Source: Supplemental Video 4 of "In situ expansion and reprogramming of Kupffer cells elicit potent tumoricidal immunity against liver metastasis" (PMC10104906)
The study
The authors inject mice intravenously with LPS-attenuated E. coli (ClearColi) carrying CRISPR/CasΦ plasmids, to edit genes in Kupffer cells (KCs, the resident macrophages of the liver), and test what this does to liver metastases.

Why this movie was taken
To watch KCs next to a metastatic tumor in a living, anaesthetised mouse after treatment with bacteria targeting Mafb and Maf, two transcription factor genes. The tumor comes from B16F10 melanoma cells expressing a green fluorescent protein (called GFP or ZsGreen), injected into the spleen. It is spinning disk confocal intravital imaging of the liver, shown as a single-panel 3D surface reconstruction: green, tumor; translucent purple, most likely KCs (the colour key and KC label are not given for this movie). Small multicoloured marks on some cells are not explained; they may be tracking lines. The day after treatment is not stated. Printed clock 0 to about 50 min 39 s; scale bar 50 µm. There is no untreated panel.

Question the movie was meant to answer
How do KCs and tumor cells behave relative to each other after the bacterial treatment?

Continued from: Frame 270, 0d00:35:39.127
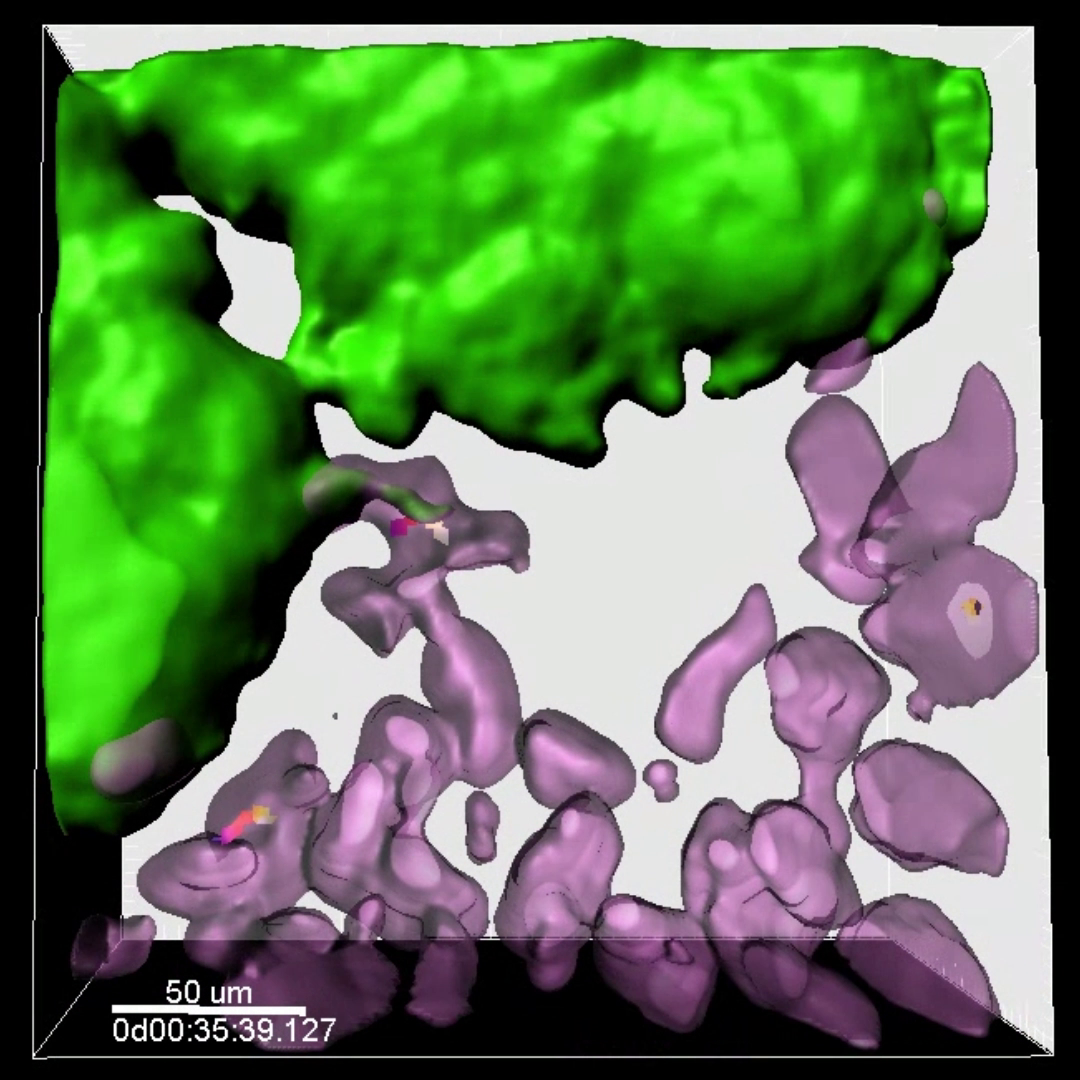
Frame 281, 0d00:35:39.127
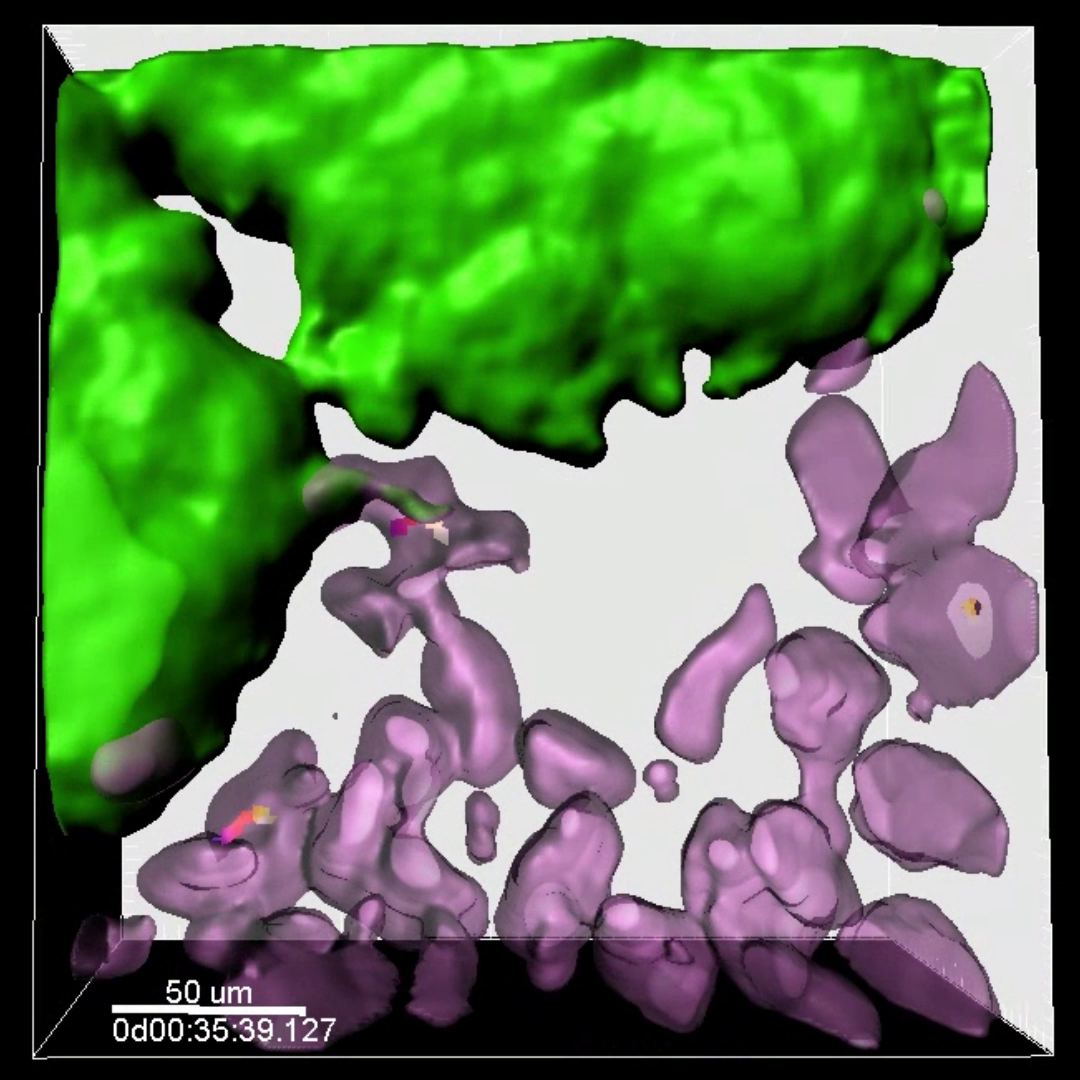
The Kupffer cells, the melanoma and the tumor-positive strand in the branched KC are unchanged because the clock is held at 35 min 39 s. The strand's link to the tumor therefore still rests on one time point, and the shrunken speck in the distant KC is no better explained.

The strand's form leaves two processes open. Its thin part is about 15 µm long and only about 3 µm thick, and it follows the KC's body. A melanoma cell could be extending a process into the narrow sinusoidal space the KC occupies. Alternatively, the KC could be pulling on tumor membrane and cytoplasm; in another movie of this study, taken 5 h after tumor inoculation, a thin beaded tumor-positive thread runs between an arrested tumor cell and a KC. A protrusion should persist or lengthen, whereas a tether should snap and leave a piece with the KC. A gap that merely closes and reopens would instead favor flickering detection.

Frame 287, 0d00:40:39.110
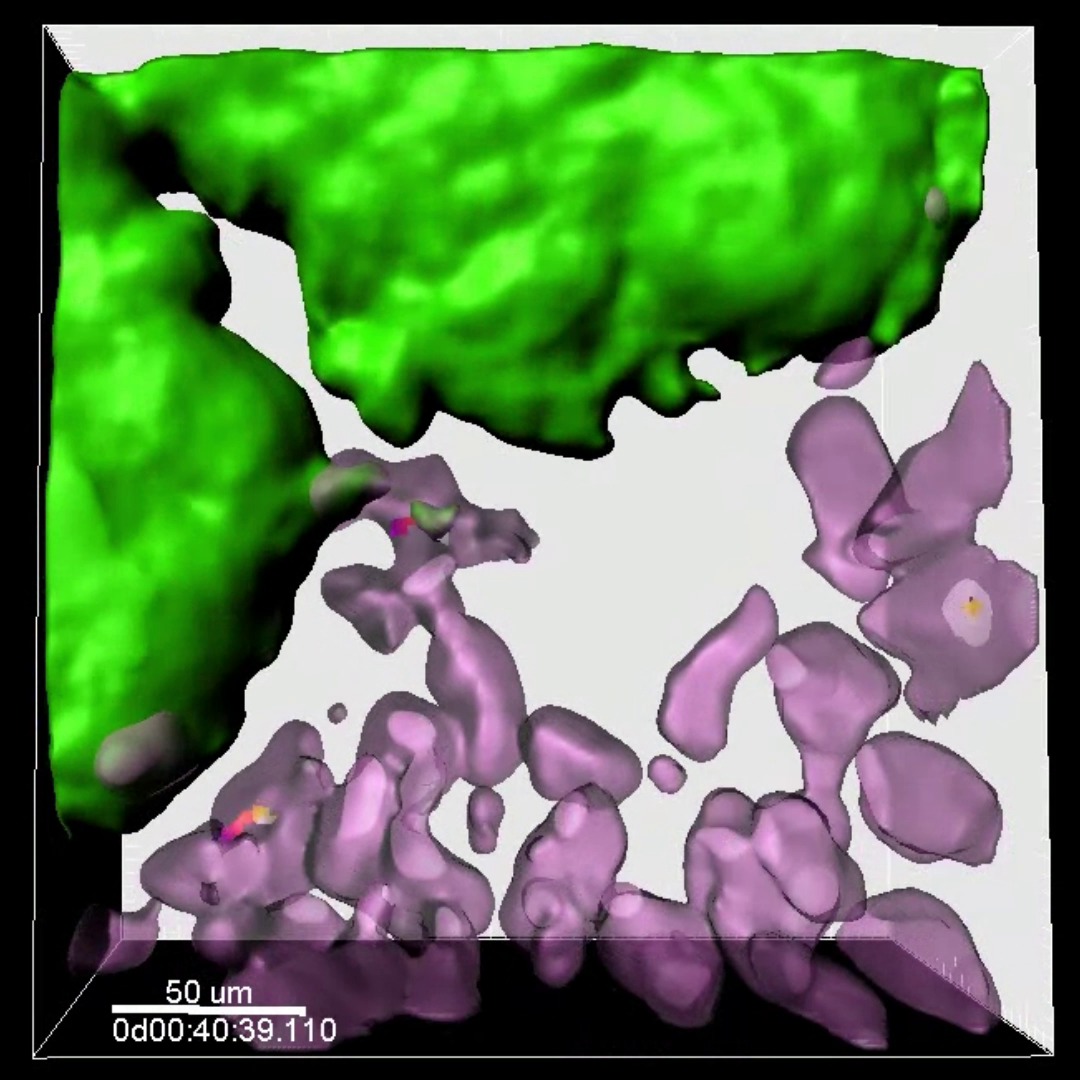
The tumor strand in the branched Kupffer cell has parted again, leaving a piece with the KC. The ZsGreen/GFP-positive bead returns at the far end of the former strand, about 12 µm long and clear of a shortened tumor projection. A snapped tether would do this, but the bead has nearly the same place and size as before the strand appeared, so a dim neck crossing the surface threshold explains the sequence at least as well. The more durable finding is that tumor material stays closely associated with this KC for about 35 minutes, in a bead or at the strand's end. Whether it is swallowed or still joined to the melanoma remains unsettled.

The host's outer arm thins and becomes ragged, possibly a process pulling back. The tiny TIM4-positive dot in the open zone grows to a body about 5 µm wide, so it is more than a passing fleck, though a KC process and a cell rising in depth both fit. The large distant KC broadens its lower edge, and its pale gap holds at most a dark dot. The two tumor masses separate again in view, and the upper margin remodels over a few micrometers, without clear loss of bulk.

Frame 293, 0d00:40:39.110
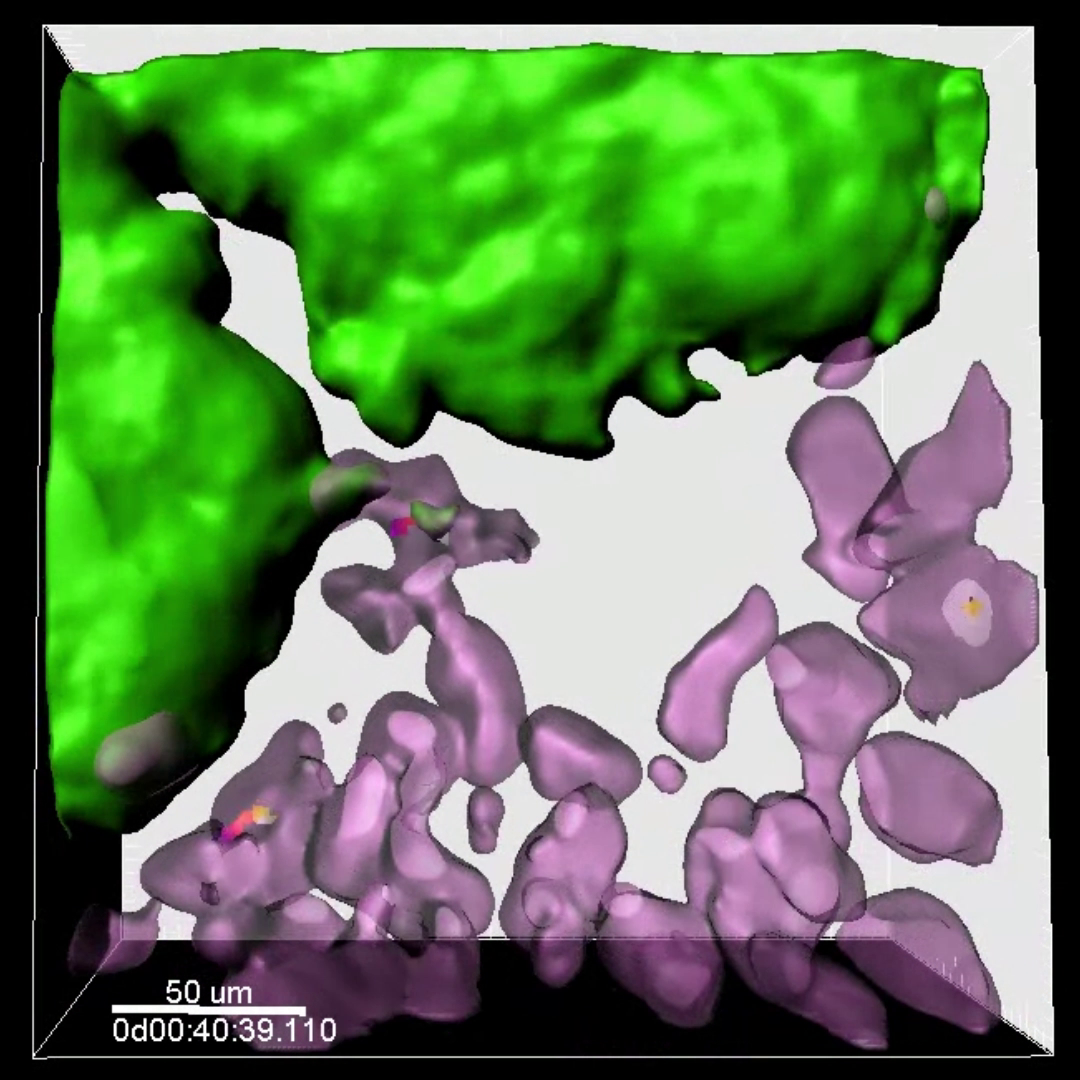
The Kupffer cells, the melanoma and the bead in the branched KC are unchanged because the clock is held at 40 min 39 s. The re-separated bead therefore still rests on one time point, and a snapped tether and a flickering neck remain equally open.

Contact between KCs and tumor may be wider than the branched cell alone suggests. Two small, rounded KC surfaces overlap the tumor itself, one on the lower mass and one at the far edge of the upper mass. They could be the exposed parts of KCs partly embedded in the lesion or cells lying over it, and the opaque tumor surface could hide the rest. This gives modest support to my earlier suggestion that some KCs are concealed. Neither contact shows a separate tumor piece in the KC, so touching the tumor does not by itself mean uptake.

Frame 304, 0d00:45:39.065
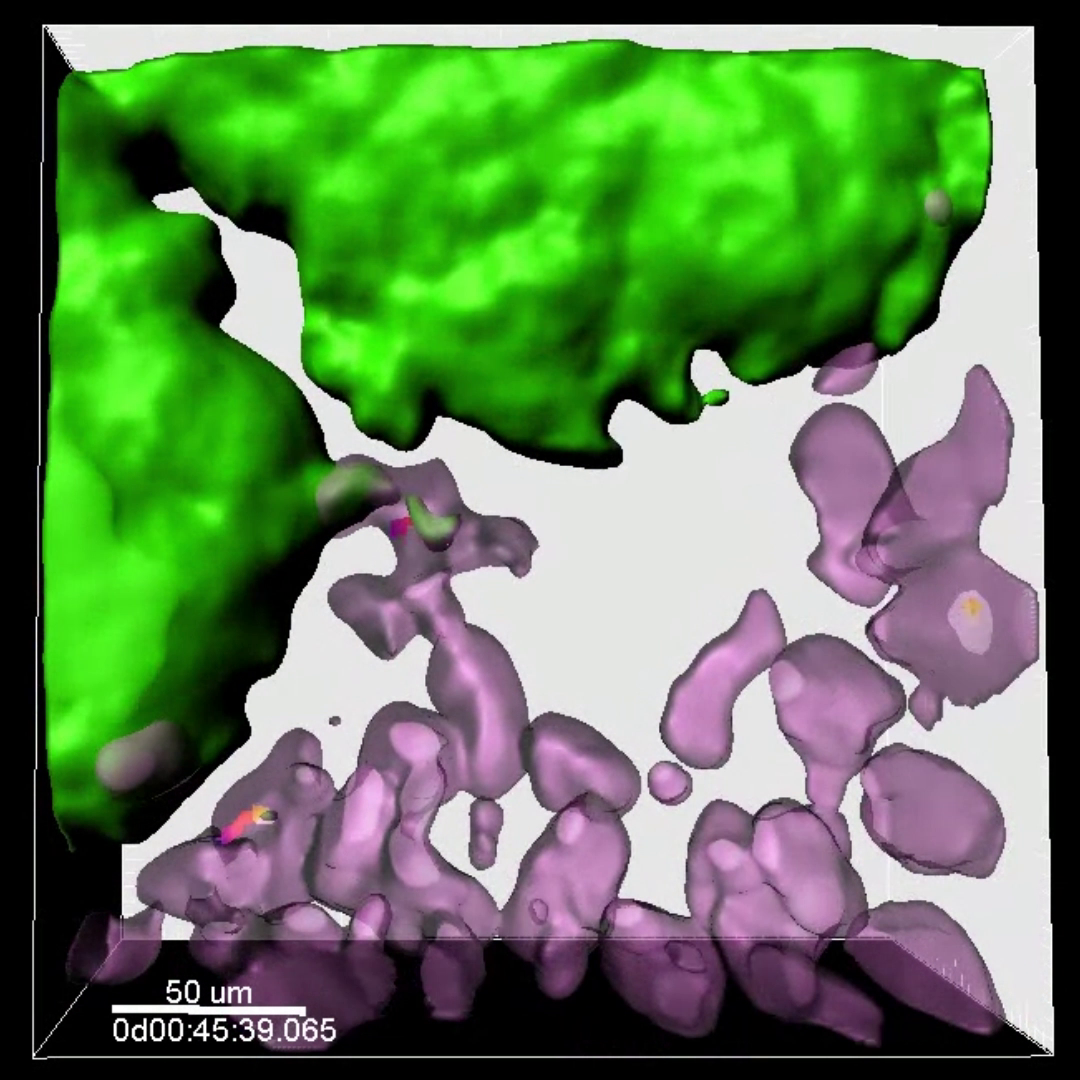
The branched Kupffer cell keeps its tumor piece, which now reaches back toward the melanoma. The ZsGreen/GFP-positive bead gains a tapered tail, growing from about 8 to 13 µm tall, and the tail points at the tumor projection across a gap of only a few micrometers. It lies roughly along the earlier strand, which favors a thin melanoma process whose neck fades in and out of detection over a snapped tether recoiling into the KC. A retained fragment changing shape remains possible.

At the upper tumor margin, a thin finger becomes a separate piece about 6 µm long with no visible KC touching it. Separation in this rendering therefore does not require a KC bite, although tumor shedding is possible.

A small speck, probably tumor-positive, reappears in the KC nearer the lower mass, within about 3 µm of its original place in the cell once drift is allowed for. It is probably the same fragment, held or lying beside the KC since the start and dipping below detection, rather than one digested and replaced. The small TIM4-positive body in the open zone persists but looks smaller. The branched KC's ragged arm smooths without shortening, so my suggestion of retraction is unsupported. Neither tumor mass visibly shrinks.

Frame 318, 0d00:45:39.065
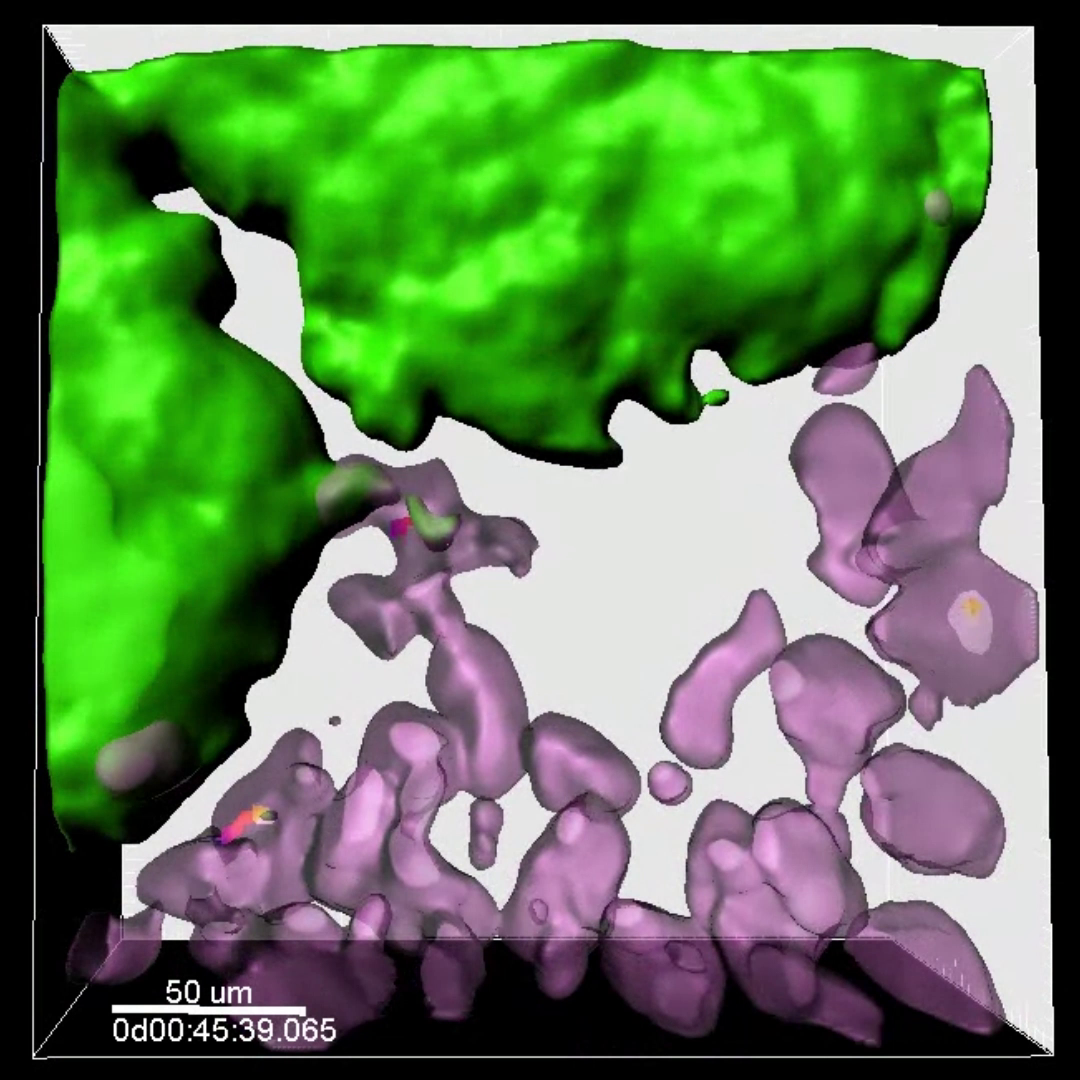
The Kupffer cells, the melanoma and the tumor piece in the branched KC are unchanged because the clock is held at 45 min 39 s. The bead's new tail and the piece beside the upper margin therefore still rest on one time point.

The KC arrangement raises a question this movie is too short to answer. Many KC bodies lie closely packed in the tissue away from the upper tumor mass. In cultured macrophages, losing both MafB and c-Maf permits continued self-renewal, so such packing could reflect local expansion after editing. Normal KC density, recruited macrophages or depth projection could look the same, and there is no untreated liver for comparison. A macrophage division cycle usually takes most of a day or longer, so the absence of a clear KC division in about 45 minutes does not argue against expansion. What the movie can test is local engagement, and there the KCs work largely from fixed positions.

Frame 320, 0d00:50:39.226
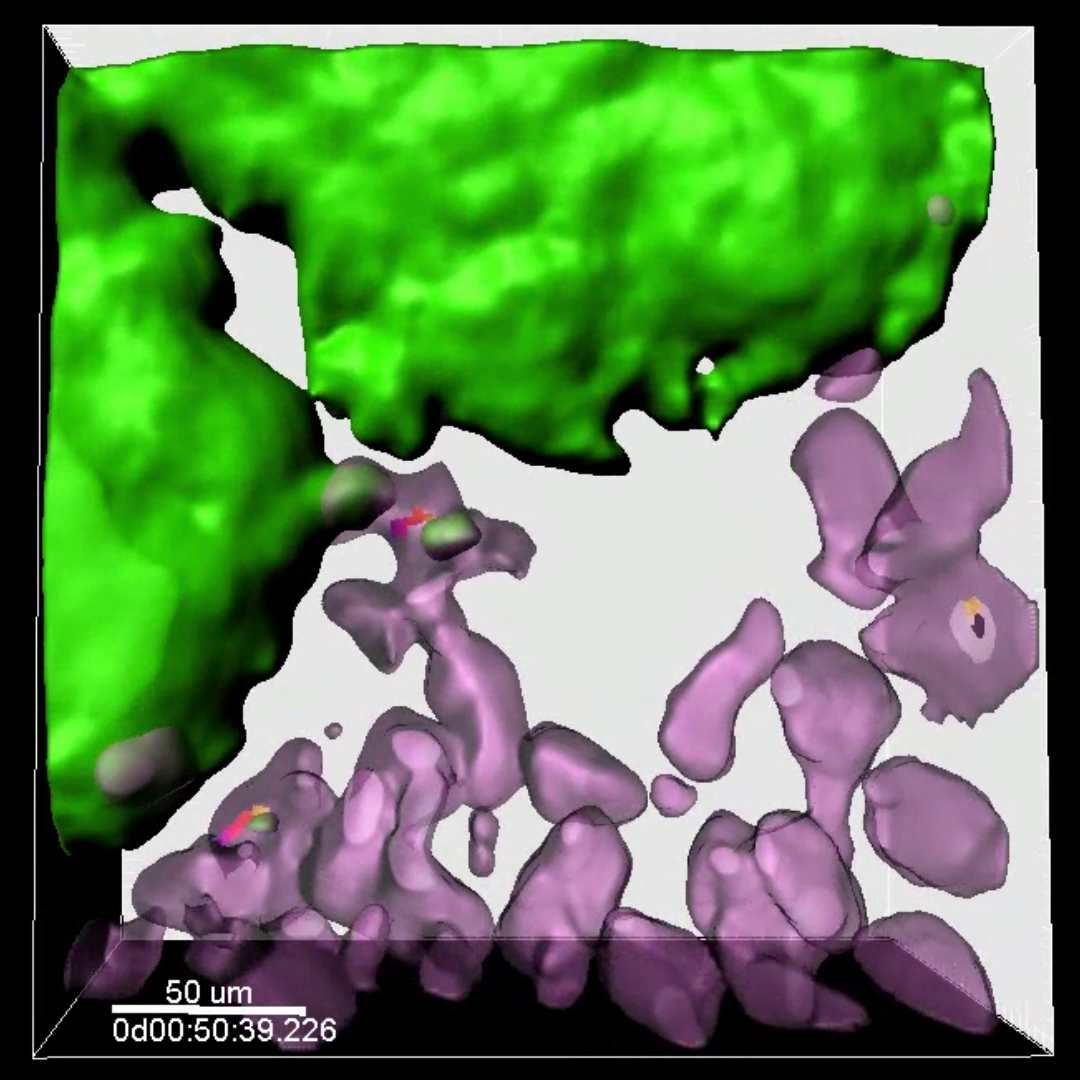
The branched Kupffer cell again has a compact tumor piece within its outline, and for the first time the piece clearly moves relative to its host. The ZsGreen/GFP-positive bead loses its tail, becoming about 14 µm wide and 11 µm tall, roughly five times its projected area when it first appeared. Its far edge advances about 5 µm away from the tumor while the KC moves less than 2 µm, and the gap to the blunt tumor projection widens to roughly 8 µm. This modestly revives the uptake reading, since a swallowed piece would round up and be carried inward, though a neck below detection remains possible.

The speck in the KC nearer the lower mass is now clearly tumor-positive and about 6 µm long, still near its original place in the cell, so that association is durable. A dark speck returns in the distant KC's gap, but its identity is unclear.

The piece beside the upper margin has rejoined the tumor, so shedding no longer fits well, and the two tumor masses touch again at a narrow point. Neither mass clearly shrinks. Over 50 minutes, KCs stay in place while tumor material remains with or recurs in at least two of them; without an untreated liver, this cannot be credited to Mafb/Maf editing.

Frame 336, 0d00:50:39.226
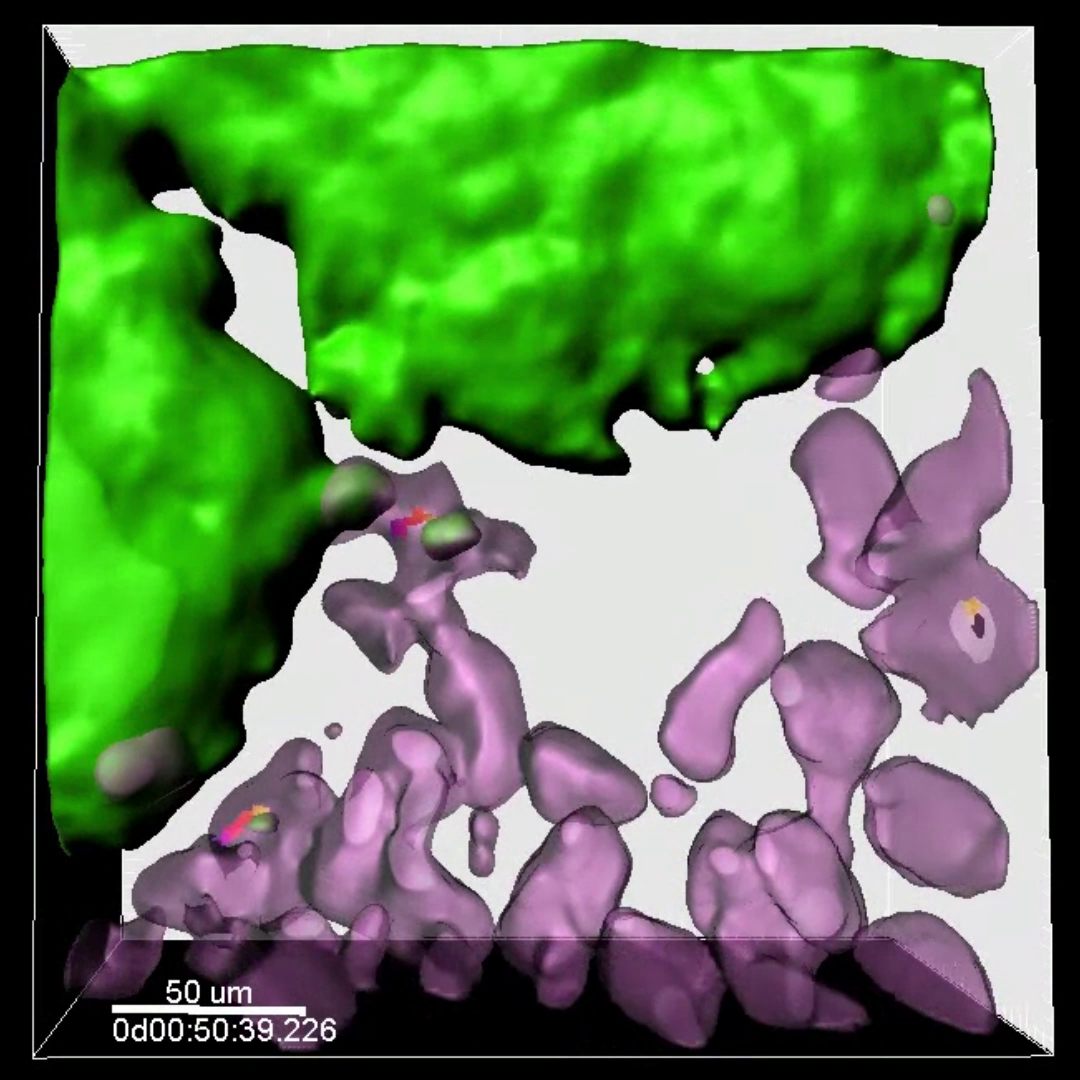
The Kupffer cells, the melanoma and the tumor-positive pieces are unchanged because the clock is held at 50 min 39 s, the movie's last printed time. The bead's shift within the branched KC therefore rests on a single time point, with no later one to show whether it continues.

One point does hold at every time point at which a separate bead is seen: it is seen through the translucent KC surface, so it lies inside or behind the KC, not in front of it. Uptake by a macrophage lodged in a sinusoid would explain this, but so would a thin melanoma process or debris lying against the cell's far side. A cross-section placing the material inside KC membrane, or a marker of acidic phagosomes, would separate these. Complete digestion could take hours, so persistence of the bead does not argue against uptake.

